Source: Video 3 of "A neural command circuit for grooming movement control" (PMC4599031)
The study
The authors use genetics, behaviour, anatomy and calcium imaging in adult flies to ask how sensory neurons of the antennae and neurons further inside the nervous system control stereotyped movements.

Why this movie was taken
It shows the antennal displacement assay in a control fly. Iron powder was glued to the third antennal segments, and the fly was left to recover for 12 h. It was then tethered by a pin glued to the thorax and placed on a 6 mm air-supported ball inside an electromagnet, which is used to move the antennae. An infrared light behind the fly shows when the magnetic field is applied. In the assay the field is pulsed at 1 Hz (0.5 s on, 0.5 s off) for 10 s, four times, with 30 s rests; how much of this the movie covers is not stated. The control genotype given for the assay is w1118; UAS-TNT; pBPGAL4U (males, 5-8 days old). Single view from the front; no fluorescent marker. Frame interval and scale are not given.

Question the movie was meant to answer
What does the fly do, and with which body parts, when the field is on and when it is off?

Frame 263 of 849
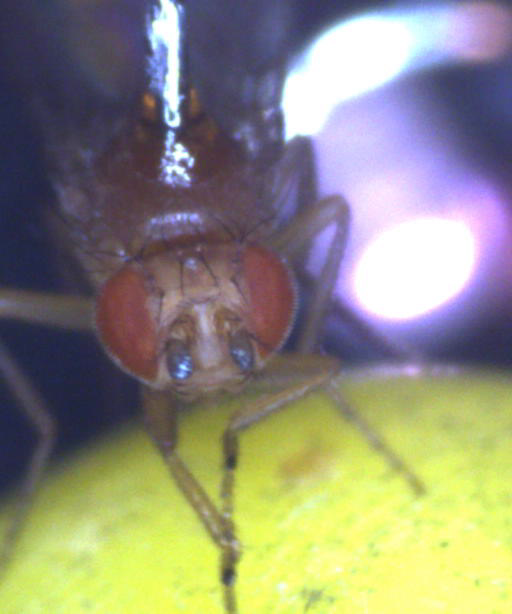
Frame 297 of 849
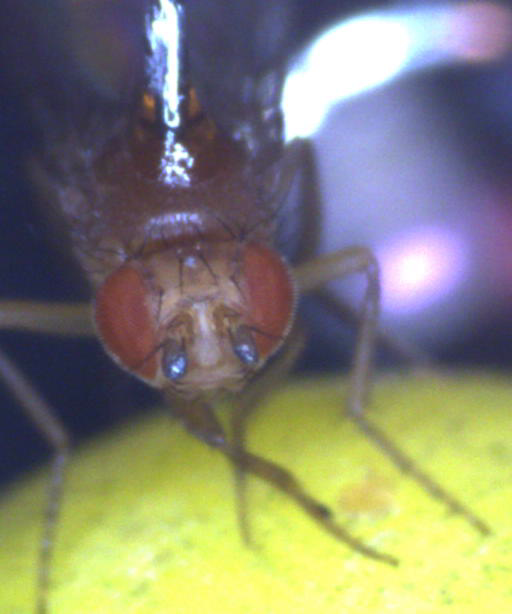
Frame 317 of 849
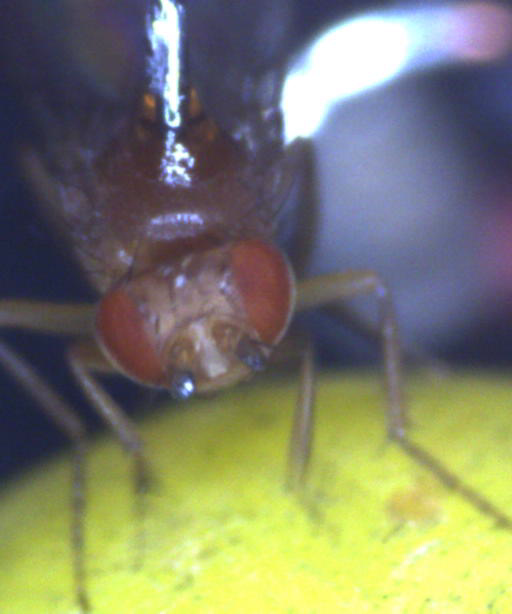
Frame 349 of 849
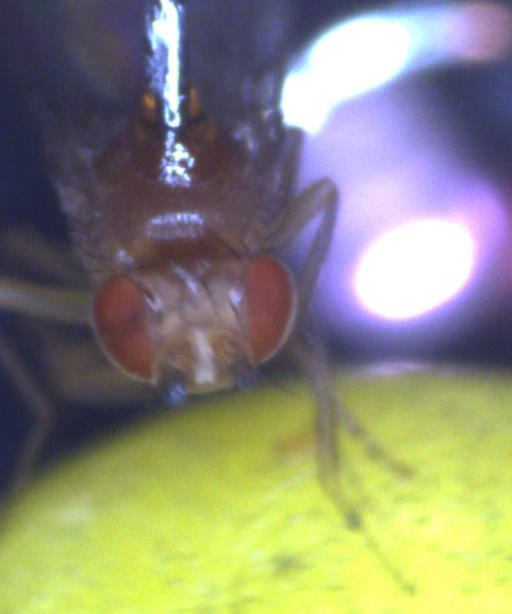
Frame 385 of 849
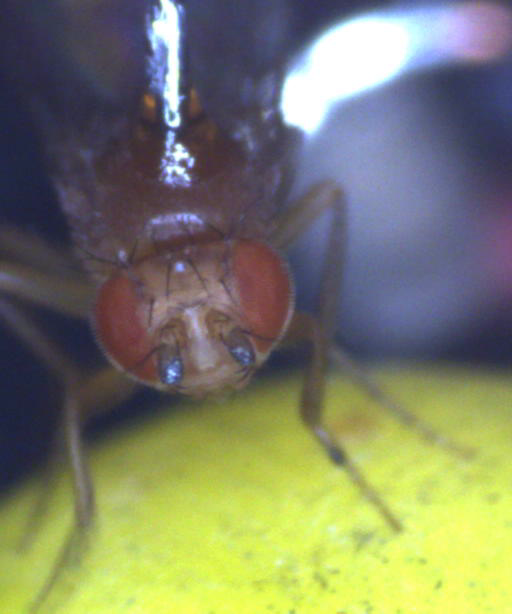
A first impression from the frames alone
Both later walking bouts start after rubbing has carried the planted middle leg to a similar extreme posture. Seen: during rubbing the ball creeps toward the fly's left with the middle legs planted. The left middle leg's knee sinks and its femur becomes nearly horizontal across 263, 291, 297, 315 and 317, and again across 582, 606, 655, 679 and 703. Walking follows each time, from about 319 and about 706, and the knee is higher again in 340 and 721. Established: joint and load sensors can trigger corrective steps at extreme leg positions. Inference: grooming may end in walking partly because rubbing slowly displaces the support legs until proprioceptors demand a step, rather than because the grooming drive decays. The notes treat the ball drift as a passive by-product and do not link it to the change of behaviour. There are only two cases.

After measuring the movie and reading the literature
Leg posture does not predict grooming-to-walking switch
In one tethered fly rubbing its front legs, the floating ball sometimes shifts and drags a planted middle leg, but that leg reached a clearly unusual position before only one of the two stepping episodes, so the movie gives little reason to think that leg posture ends grooming.

The test that would settle cause, locking the ball or silencing leg sensors in many flies, cannot be run here, and the tests that could be run went mostly against the idea.

The first reader proposed that rubbing on a floating ball slowly drags the planted left middle leg to an extreme posture and that the fly then walks, so that leg sensors may end grooming.

The basic movement is real in 2 of 2 episodes in this one fly. During foreleg rubbing the ball sometimes turns to the fly's left and the planted middle knee sinks. Sampled knee height broadly follows ball position (rho 0.83 and 0.69), though late in the second episode the knee rises while the ball still moves the same way.

The extreme posture occurs in only 1 of 2. In the first the knee falls from y 201 to 284 and the femur becomes almost horizontal. In the second it stays at 216-231 for most of the rubbing, within the 240-265 reached in ordinary walking. The first shift is a burst, not a creep. Of 6 ball-shift bursts while the fly groomed with planted middle legs, 2 were followed by stepping, and one of those overlaps a hind-leg step.

The outcomes differ. After the first, the fly makes a head stroke at 315 as the field goes off, takes a few steps from about 319, and is grooming its head again by 337-341: grooming was interrupted, not ended. After the second it walks to the end. Legs also reposition at the first field onset with no rubbing before it.

The best reading is that the ball, probably pushed by foreleg strokes, displaces planted legs passively. The first stepping may be an ordinary correction of posture; the second is more simply a return to walking about 5.5 s after the last pulse. These causes are inferred. In the idea's favour, the single truly extreme posture was followed by steps, and long grooming with high knees was not.

The paper does not score leg rubbing, ball motion or walking, and the figures of this assay show antennal and head grooming only. Its other behaviour movies have no ball. The nearest paper opened, PMC13009157, shows limit detectors that drive a fly leg from its extreme; a link from displaced support legs to the end of grooming was not found in print, and this movie does not support it.

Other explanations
1. Reader's idea: leg-limit sensing ends grooming in both cases (~7%). For: displacement precedes stepping 2 of 2; high-knee grooming was not followed by steps. Against: postures differ (284 vs ~231); knee at 216-231 for ~100 frames (583-687) with no middle-leg step; 4 of 6 bursts without stepping; the extreme was held ~16 frames, eased to 269, and a head stroke came before stepping; grooming resumed after episode 1.

2. Posture correction in episode 1 only, saying nothing about why grooming ends (~40% for that episode). For: short stepping, grooming resumes. Against: n = 1; field-off coincides; legs also reposition at the first field onset without rubbing before it, so field changes or grooming onset can do this.

3. Fading grooming drive or spontaneous walking sets episode 2 (~75%). For: ~5.5 s after the last pulse; control ethograms show grooming mostly confined to the stimulus and the seconds after it. Against: drive was not measured, and some flies groom longer.

4. Reversed cause: leg and body movement at walking onset lowers the knee. Plausible for 691-703, where the hind leg has already stepped. Not for 283-305.

5. Tracking or camera artefact (<5%). Tether and thorax stay fixed; still-period tracker reads 0.23 px per kept frame. The tracker gave a false -16 px at 299 near LED onset, and the automatic knee tracker failed in several frames (319, 659), so hand readings carry the argument.

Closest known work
Nearest: PMC13009157 (opened at passages). Hair plates on the fly coxa detect the anterior limit of leg movement, drive the leg away from it, and shape resting posture and swing-to-stance; recorded in resting, walking and front-leg grooming, partly on an air-supported ball. Same: limit sensing and posture reflex. Differs: the passages read make no claim that displaced support legs interrupt or end grooming.

PMC6594582 (opened at passages): after dusting, grooming progresses over minutes to more walking and posterior cleaning. Differs: free flies, no leg posture or ball.

PMC8694699 (opened at passages): head-sweep and leg-rub alternation is periodic and survives reduced leg feedback, which affects timing. Differs: not planted legs or walking onset.

PMC7752136, PMC8665017, PMC11446846: seen in search only, not opened.

Left as new: only the description, in one event, of rubbing with a turning ball displacing a planted leg to the edge of its seen range before a short repositioning.

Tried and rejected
Automatic knee tracking gave gross errors in several frames (a check ran out of memory). Colour segmentation of the ball's orange mark found it in too few frames. Videos 4-6 as controls: no ball. Searches for ball turning during grooming and corrective stepping found nothing closer. A burst count was added as a test and went against the reader's idea, 2 of 6.

